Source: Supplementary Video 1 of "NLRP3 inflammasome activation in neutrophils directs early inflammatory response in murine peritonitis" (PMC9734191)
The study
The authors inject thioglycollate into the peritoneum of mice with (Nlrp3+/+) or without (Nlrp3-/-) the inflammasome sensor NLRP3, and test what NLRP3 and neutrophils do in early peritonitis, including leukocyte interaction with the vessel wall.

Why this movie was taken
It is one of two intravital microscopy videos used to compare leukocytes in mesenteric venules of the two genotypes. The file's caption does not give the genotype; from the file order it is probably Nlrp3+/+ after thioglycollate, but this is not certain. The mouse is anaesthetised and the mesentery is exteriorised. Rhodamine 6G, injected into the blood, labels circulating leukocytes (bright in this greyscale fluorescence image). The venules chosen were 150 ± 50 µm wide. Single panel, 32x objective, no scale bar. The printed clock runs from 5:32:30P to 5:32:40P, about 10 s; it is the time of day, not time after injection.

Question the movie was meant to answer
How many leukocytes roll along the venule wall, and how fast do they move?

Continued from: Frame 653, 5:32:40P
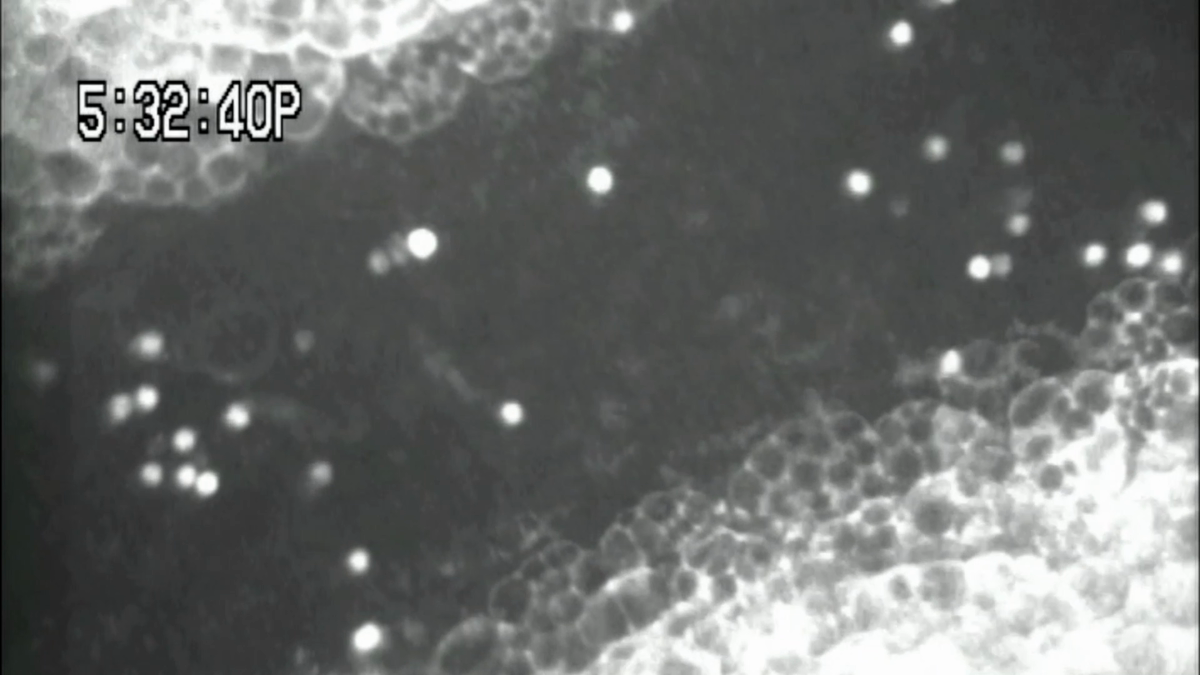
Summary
Leukocytes in this mesenteric venule are held at the wall by brief bonds that break and re-form, so they roll instead of leaving with the stream. In other inflamed venules, endothelial P- or E-selectin binding PSGL-1 does this; no molecule is labelled here. From 5:32:30P to 5:32:40P, rhodamine 6G-positive leukocytes advance in one direction past nearly fixed fat, and new cells replace those leaving. Neighbours often differ: one member of an upper trio pulls away over 5:32:33P–34P while its partner creeps. Cells also slip and are braked again, as at 5:32:31P, 32P, 36P and 39P; in flow chambers each broken tether gives such a forward jump (PMC4928115). Two possible long skips of about 14 and 18 diameters end at the lower fat edge (36P and 37P). At 38P–39P most cells slow together, then partly recover. Early candidates for firm adhesion all crept forward, so no lasting arrest was shown, and no cell visibly crossed the wall. Late on, arrivals bunch upstream while the middle of the venule empties.

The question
Largely answered for this venule. About 35–40 leukocytes are in view at any time, including dim ones, and nearly all roll. About 12 cross the middle of the view in 11 s and about 23 cross farther downstream, so the flux is roughly 65–125 per minute, higher downstream because a crowd was already there. Measured over half-seconds, the median speed is 1.5 diameters per second and half of values lie between 0.9 and 2.4; the slowest cell averages about half, and the fastest exceed four, with brief faster jumps. If a cell is 8–10 µm wide, the median is roughly 12–15 µm/s. There is no scale bar, but that size makes the gap between the fat borders about 155–195 µm, near the stated vessel width. In another study, mesenteric veins averaged about 60 µm/s unstimulated and 7 µm/s after LPS (PMC3919751), so this venule resembles an activated one. The companion movie shows only a few bright moving cells at once, mostly faster, but with one venule each and genotypes unlabelled, the effect of NLRP3 cannot be judged.

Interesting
1. Some leukocytes stay fast while neighbours stay slow (upper trio, 33P–34P). They may differ in subtype, ligand density or integrin engagement, or roll on different lanes of wall. The difference is clear; the cause is uncertain. Label Ly6G, Ly6C and PSGL-1 during tracking, and block PSGL-1 or LFA-1.

2. Rolling is abundant but no firm arrest was seen. Adhesion is often scored as 30 s without movement (PMC3919751), so an 11 s clip cannot settle it. Exteriorising tissue can itself induce P-selectin-dependent rolling, as in the cremaster (PMC3102115), so not all of this need reflect peritonitis. Record for minutes, include saline-injected controls, block P-selectin, and add chemokine to test whether cells can arrest.

3. Leukocytes bunch upstream by 40P. Several enter at about three diameters per second or faster, then brake to about one in the same upstream stretch, while cells crossing mid-vessel often go two to three. A wall patch with more selectin or lower shear could do this; L-selectin-mediated capture between cells is less supported, since catching up also makes contacts. Confidence is moderate, because the shared slowing overlaps the last arrivals. Map selectins on the same vessel after longer tracking.

4. The shared slowing at 38P–39P (21 of 25 cells) suggests that shear, as well as bonds, sets rolling speed here. Breathing or gut movement could lower flow briefly. Measure red-cell velocity and breathing alongside rolling.

